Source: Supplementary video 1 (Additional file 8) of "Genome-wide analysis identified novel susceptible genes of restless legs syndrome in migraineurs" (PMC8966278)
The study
The authors compare the genomes of migraine patients with and without restless legs syndrome, then reduce the activity of candidate genes, including vstm2l, in zebrafish embryos and examine tyrosine hydroxylase-expressing cells and fin movement.

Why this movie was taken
It is part of the behavioural test, in which pectoral fin movement stands in for limb movement. Left panel: AB wild-type embryo. Right panel: vstm2l morphant, from an embryo injected at the one-cell stage with 16 ng of the splicing morpholino MO2. Both are 5 days post-fertilisation (dpf), mounted on glass slides under 1% low-melting agar and filmed through a dissecting microscope under normal laboratory lighting. There is no fluorescent marker. The label says the films last 30 seconds and are repeated; no clock or scale bar is shown, and the frame interval is not given.

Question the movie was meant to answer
How do the pectoral fins move in each embryo, and does the flapping frequency differ between wild type and vstm2l morphant?

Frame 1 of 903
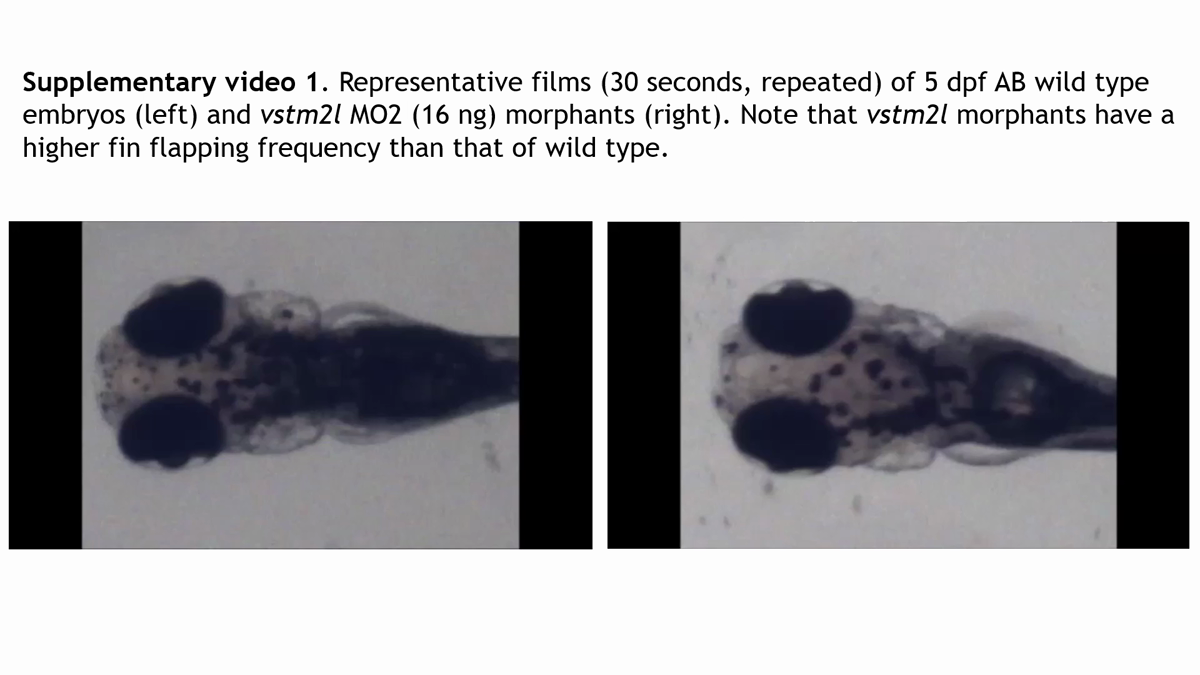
Two 5 dpf zebrafish lie dorsal side up in agar, and their pectoral fins are the system under test. Each fin is a thin flap moved by opposing muscles, abductors that swing it out and adductors that pull it in, driven by motor neurons near the hindbrain-spinal cord junction. In other studies of larvae, the two fins often open together as a slow swimming bout begins, then alternate at about 30 beats per second. They fold against the body during fast swimming, and stir water over the skin to aid gas exchange (PMC4097112). Dopaminergic neurons, which express tyrosine hydroxylase, send axons to the spinal cord and modulate locomotor output. The experiment asks whether blocking vstm2l splicing changes how often this circuit fires the fins; any route through dopamine is a hypothesis the movie cannot test.

Both animals have the basic anatomy in place: pigmented eyes, melanophores over the head, clear, probably otic, vesicles behind the eyes, and fins just behind those. In the wild type, both fins lie folded along the flanks, consistent with rest or the end of an adduction. In the morphant, one fin is folded while the opposite one is fainter and stands slightly off the body, probably because the body is a little rolled and that fin lies at another depth. One frame cannot give a frequency, so the caption's claim of more frequent morphant flapping remains to be checked.

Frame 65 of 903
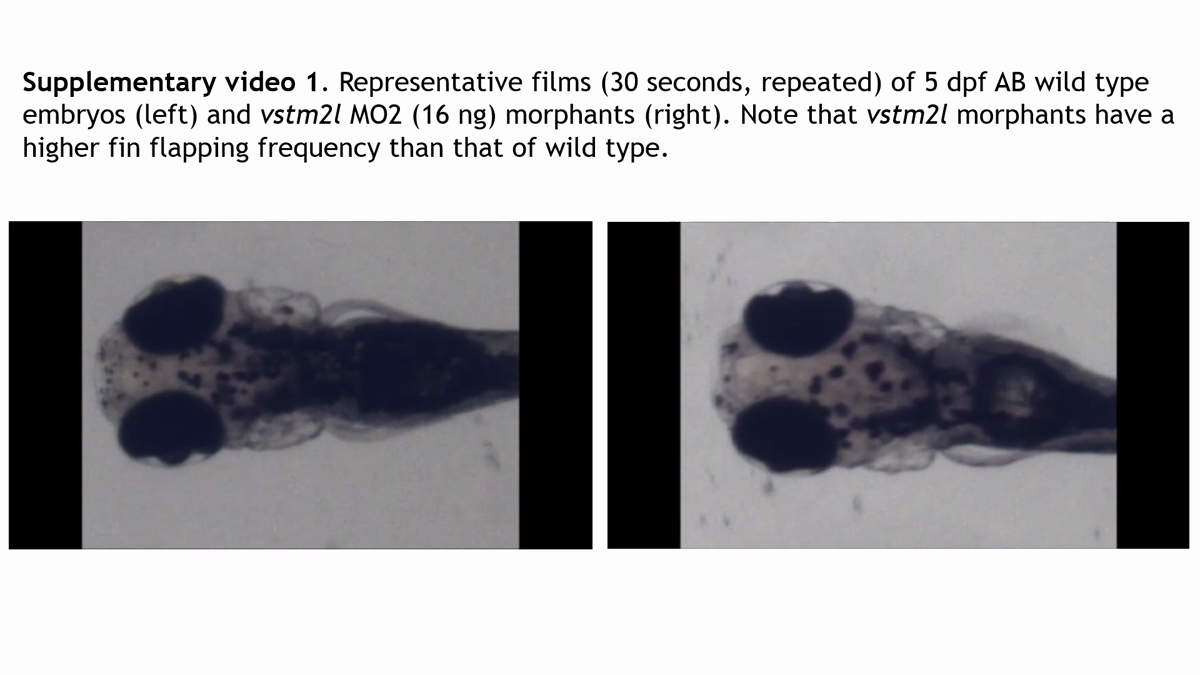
The morphant's fin circuit stays silent over this interval, while the wild type's makes one small, brief movement. The wild type's fins bow outward slightly at frame 23, one much more than the other, and are back at the flanks by 25, so abductor muscle probably fired weakly and for less than four frames. Otherwise both of its fins keep their folded pose.

The morphant holds its posture throughout, with one fin folded and the fainter one standing slightly off the opposite flank. That steadiness supports a resting pose, seen through a slightly rolled body, over a stroke in progress, though it cannot show whether the abductor muscle holds some tone.

Larval fin movement is known to come in bouts separated by pauses, so the morphant's stillness need not mean weak drive or paralysis. So far the only fin movement belongs to the wild type, and the morphant's higher flapping frequency is not yet visible.

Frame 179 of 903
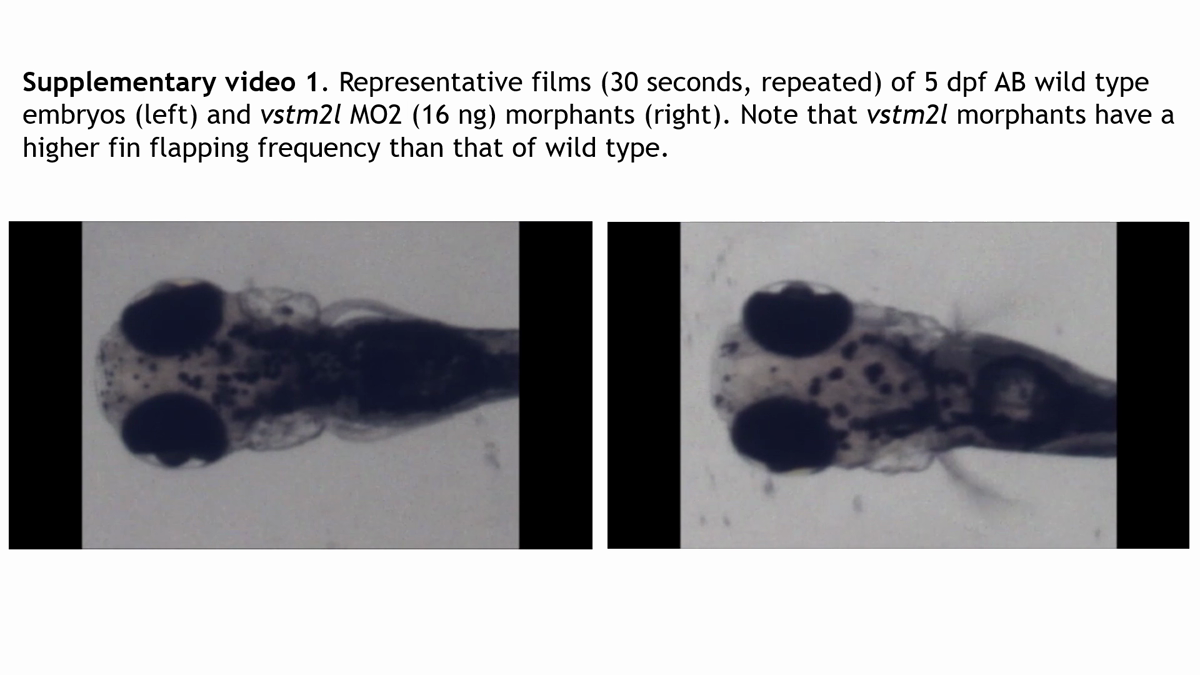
The morphant's fin circuit switches from rest to a series of short episodes. Both fins stay folded through frame 119, then swing out at 121–123, 141–143 and 159–161, and leave the flanks again at 177. Between these they return fully and settle for roughly 12 to 16 frames, so this is repeated initiation and not one continuous bout. The first episodes are small; by 161 and 177 the fins reach nearly a right angle to the body, so recruitment probably grows from one episode to the next.

The two fins leave the flanks together each time. In other larvae fins beat near 30 Hz (PMC4097112), so each exposure can smear a whole beat, and alternation within an episode cannot be excluded. The visible trunk shows no undulation, although agar restrains the body and the tail is out of view.

The wild type is not still: its fins move briefly at 85–89 and at 123, one lifting farther than the other. Its eyes turn as the first of these begins, and one morphant eye turns as its first episode starts at 121. In agar-held larvae, gaze shifts and attempted turns are known to be coordinated (PMC5608914), so a link is plausible. However, both wild-type eyes also turn near 171 with its fins folded.

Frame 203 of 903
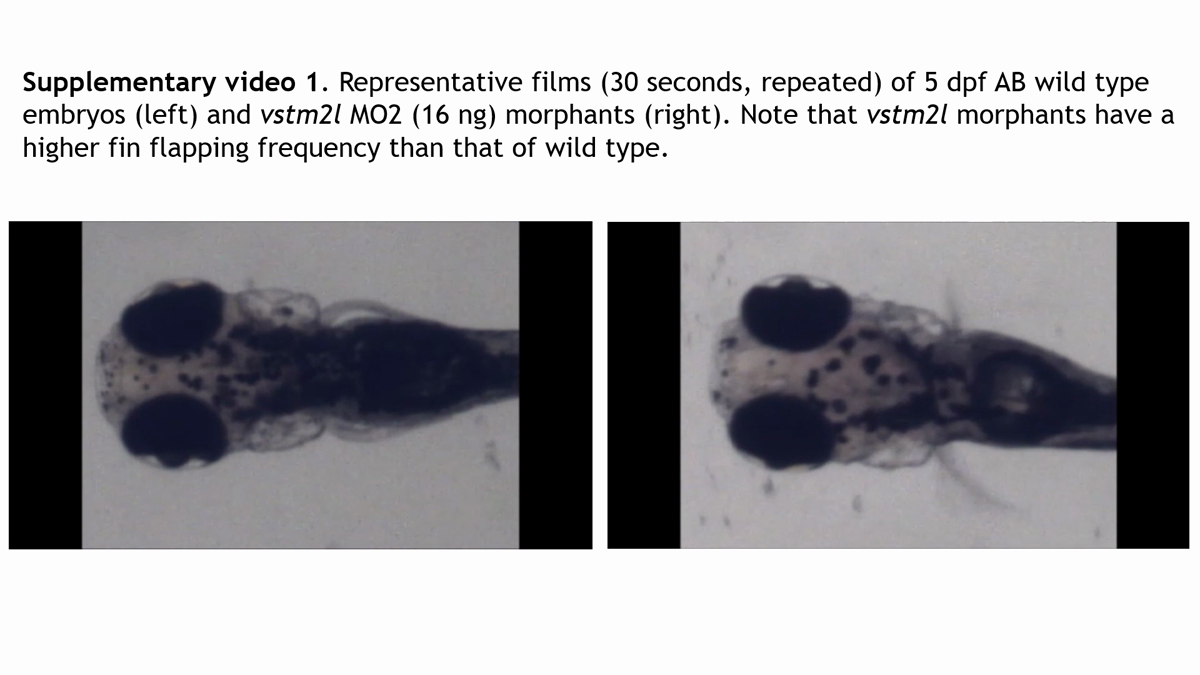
The morphant's fin circuit ends one short episode, rests briefly and starts another, while the wild type's fins stay folded. The fins that opened at 177 are still beating at frame 183, the sharper one is almost back at the flank by 185, and both rest through 195. By 197 both are out again, blurred by motion, and they remain abducted at 203. The rest thus lasts only about a dozen frames, similar to the gaps between the earlier episodes.

Both fins stop and restart within the same few frames, so a shared command, probably from the hindbrain, may gate the motor pools on both sides. Within the episodes the two fins often sit at different angles, as at 183 and 203, which would fit alternation but does not prove it.

The head and trunk jolt slightly at 203, by a few per cent of a fin's length. Axial muscle may be contracting weakly with the fins, or the body may simply recoil from their strokes.

The fainter fin returns to its earlier stance, supporting a resting posture or body roll over sustained abductor drive. Short, regular rests could raise the flap count as well as faster beating within episodes.

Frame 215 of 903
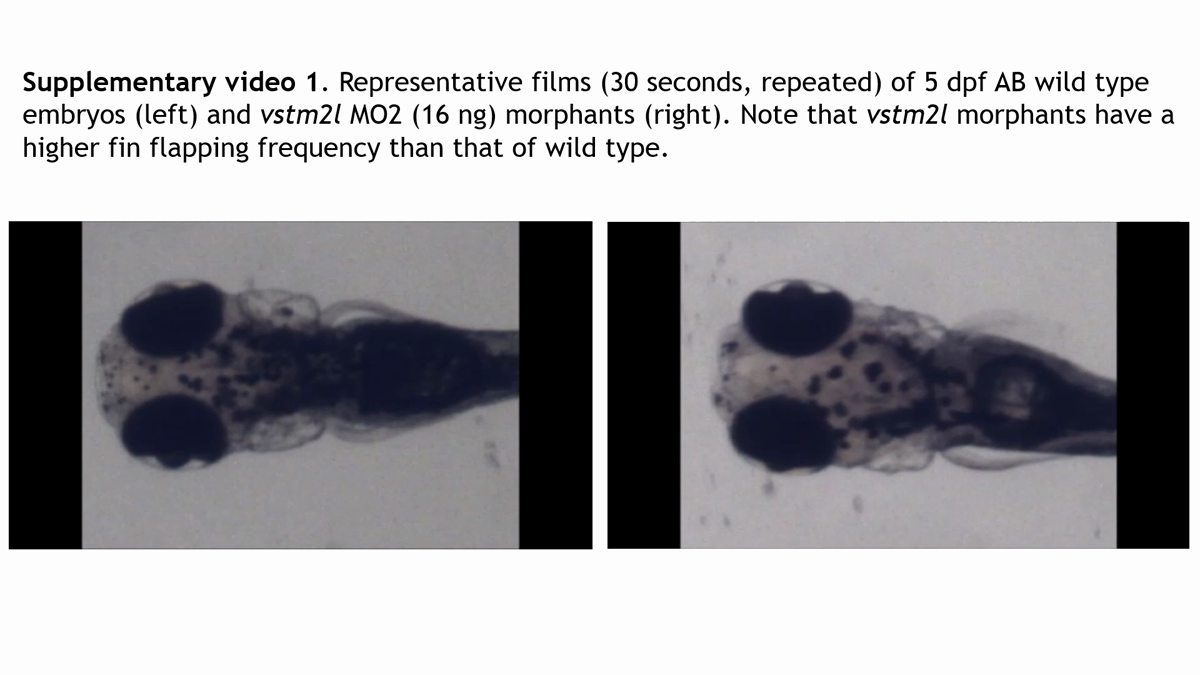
The morphant's current episode ends here, after about ten frames with both fins out, a little longer than the ones before it. Both fins stand out at about a right angle at frame 205, smeared by motion. By 207 the sharper fin has swung back almost to the flank while the fainter one is still well out; that one follows by 209.

Both fins being out together, then returning with a short lag, gives no sign of strict left-right alternation in this last stroke, although beats near 30 Hz would be too fast to follow here. A shared stop signal with each side finishing its own cycle would fit, but this is a guess.

The return has two phases: a rapid adduction, then a slow settling of the sharper fin against the flank from 209 to 215. Adductor contraction probably drives the first, with elastic recoil or fading muscle tone completing the second.

The wild type's fins stay folded in this interval.

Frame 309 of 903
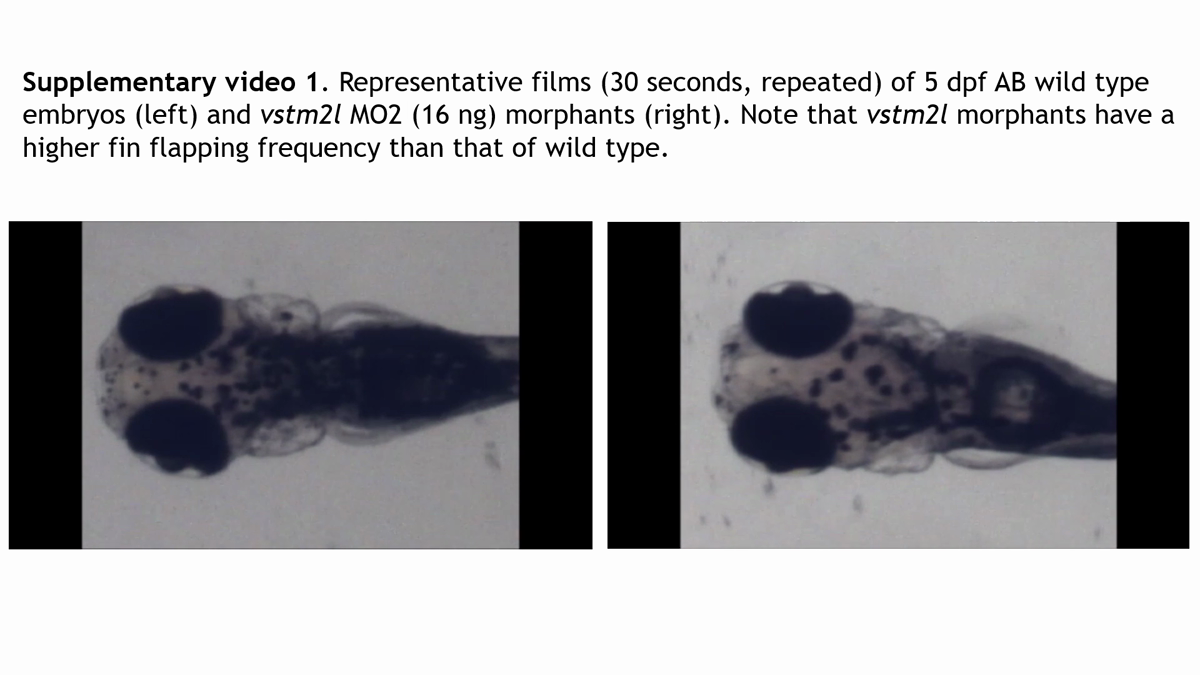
The morphant's fin circuit fires two more short episodes, at frames 227–231 and 257–265, with both fins abducted and smeared by motion. Between them the fins stay folded for about 25 frames, and after the second they rest at the flanks for more than 40, a much longer pause than those before it. Both fins leave the flanks together each time, supporting a command shared by the two sides.

The wild type moves as well. One fin bows off the flank at 217, and again more widely at 295, each time back within two to four frames, while its partner barely shifts. These look like brief one-sided abductions, so its fin drive is weak and short but not absent.

The wild type's eyes begin to turn near 307, one toward the nose and the other toward the tail by 309. This resembles a conjugate saccade, driven by hindbrain neurons and the extraocular muscles.

So far, the morphant's fins stay out longer and swing wider than the wild type's; stroke rate within episodes is unresolved.

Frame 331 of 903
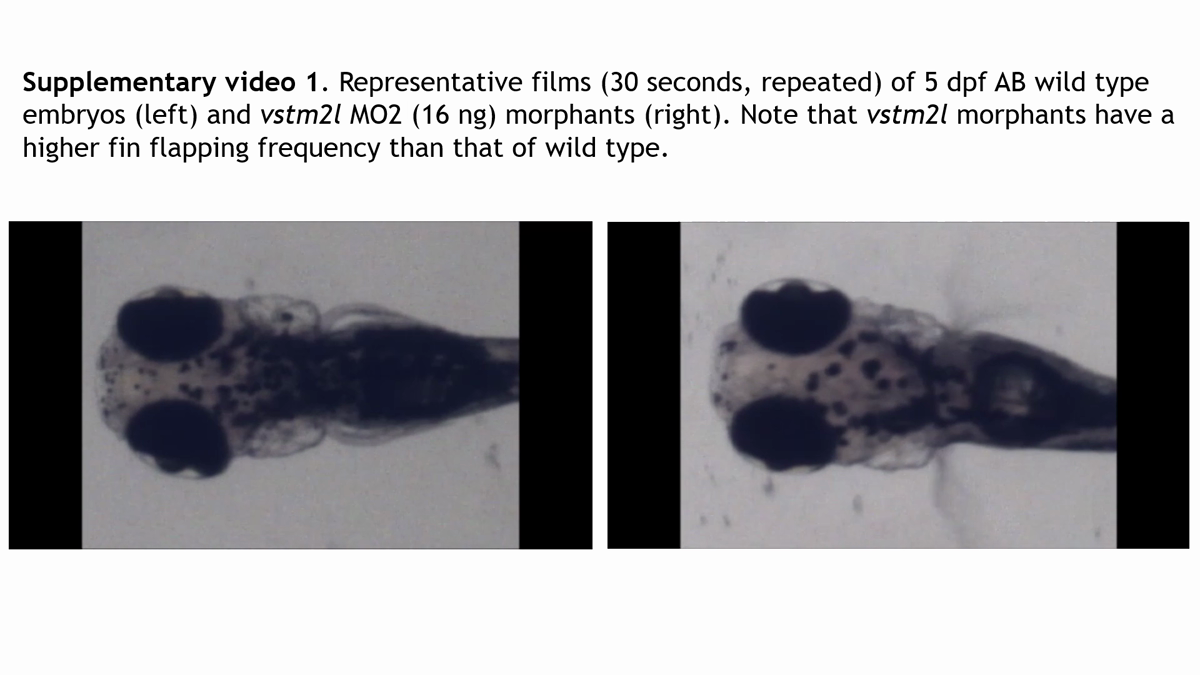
The morphant's fin circuit fires again after its long rest, driving two separate episodes in this interval. Both fins leave the flanks at frame 311, stand at about right angles by 315, and are back by 321. They stay folded for only a few frames before both are out again at 327 and still blurred at 331. Left and right abduct and return nearly together, so recruitment of both abductor pools by a shared hindbrain command remains likely, although beating too fast to resolve could still alternate within an episode.

The wild type fires its fins at the same moment as its gaze shift. As its eyes complete their turn, one fin lifts clear of the flank at 311 and its partner lifts its tip; both sink back by about 319, while the eyes hold their new position. This is a second case, after frame 85, of a wild-type fin movement starting with an eye turn. It fits a shared or linked drive to gaze and fins, though the turn near 171 had no stroke.

The morphant's movement is wider and lasts longer, and the stroke rate within each episode remains unmeasured.

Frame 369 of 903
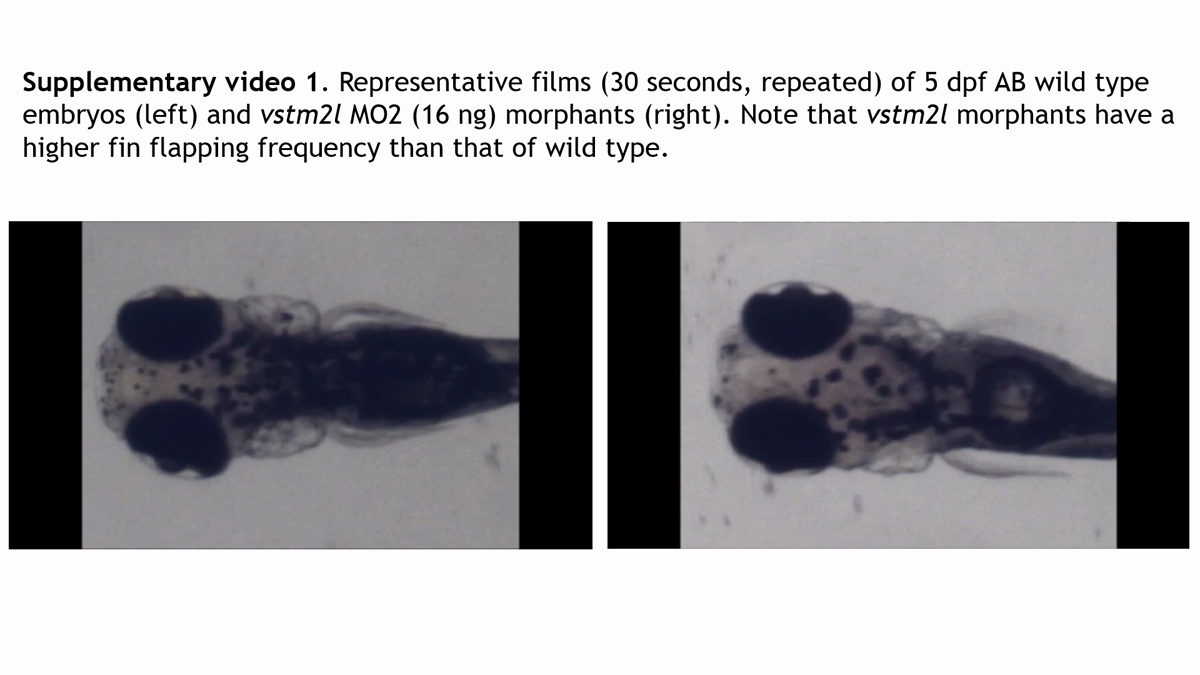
The wild type's fin circuit fires its widest two-sided stroke so far: both fins are folded through frame 361, swing out and blur at 363, and are sinking back at 365–367, with one still slightly off the body at 369. Its earlier movements were smaller and mostly one-sided, so this shows that both abductor pools can be recruited together and that agar is not locking either fin. Its eyes hardly move, so a stroke does not need a gaze shift. Left and right opening together is therefore not peculiar to the morphant.

The morphant's fins return by about 333, settle by 350 and rest until 359, then swing out at 361–367 in another short episode. By 369 they are nearly back but not yet settled. Both animals stroking at 363 is probably coincidence, since the panels appear to be separate films.

The contrast is between brief, small strokes in the wild type and longer, wider episodes in the morphant, not between absence and presence. The wild type's fins swing through a smaller angle and are out for only two to four frames.

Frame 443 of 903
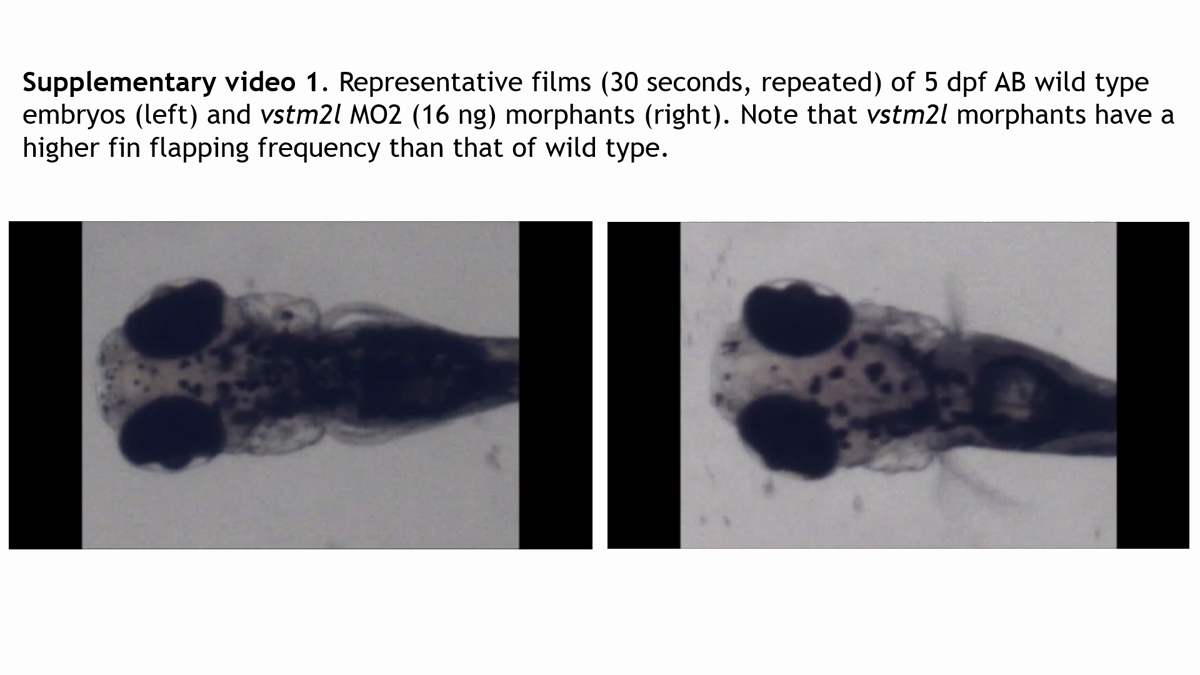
The morphant's fin circuit now fires regularly, with a full return each time. Its fins are out and blurred at frames 389–395 and 411–417, and out again at 443, with folded rests of roughly 15 to 25 frames between. The two fins leave and return together, supporting a shared command to both sides, although at 394 and 443 the fainter fin stands nearly perpendicular while the sharper one is less open. That could be a small phase lag or body roll.

The wild type makes two small, brief movements on both sides. Its fins bow off the flanks at 391 and one lifts its tip at 393; at 425 both bow outward again, one more than the other, and close within about four frames.

The second of these coincides with a gaze shift: the wild type's eyes swing back the opposite way from 423 to 427. The morphant's eyes turn between 441 and 443, exactly as its fins open. Both resemble conjugate saccades. With the earlier cases at 85 and 311, a linked drive to gaze and fins becomes a better-supported guess. In other larvae held in agar, gaze shifts and attempted turns are coordinated by a hindbrain population (PMC5608914), which may also reach the fins.

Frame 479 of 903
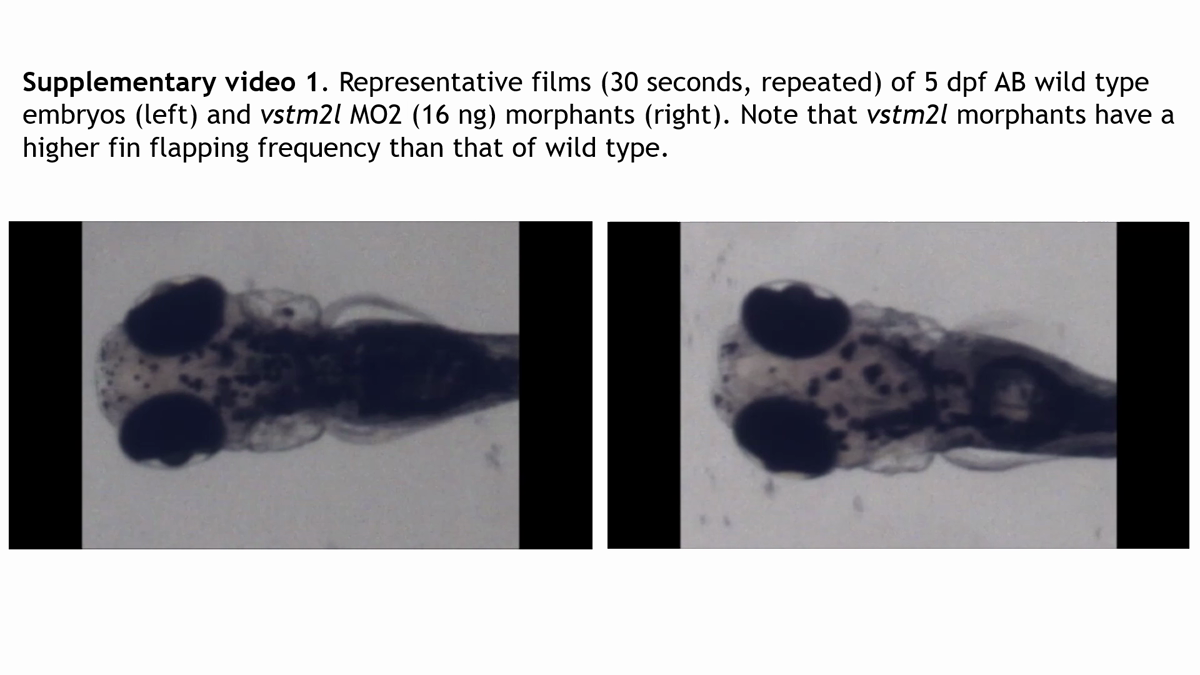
The morphant's fin circuit keeps firing, completing one episode at frames 443–451 and another at 463–471. In each, both fins stay out and blurred, swing back together and are at the flanks within two frames. The sharper fin then draws closer to the body, as at 473–479. A whole out-and-back episode thus fits within about ten frames, with the same quick return and slow settling as before, probably because adductor force fades before passive recoil finishes.

The wild type makes two small strokes. At 455 both fins bow off the flanks, one more than the other, and the larger lifts its tip free at 457 before lying back by 459. At 479 one fin arches again while its partner hardly moves. Because the arch appears within two frames and vanishes as quickly, weak, brief abductor drive explains it better than a held pose. The eyes do not turn with either stroke. The wild type's circuit is therefore more active than its quiet posture suggests, but the morphant's episodes are far wider and last several times longer.

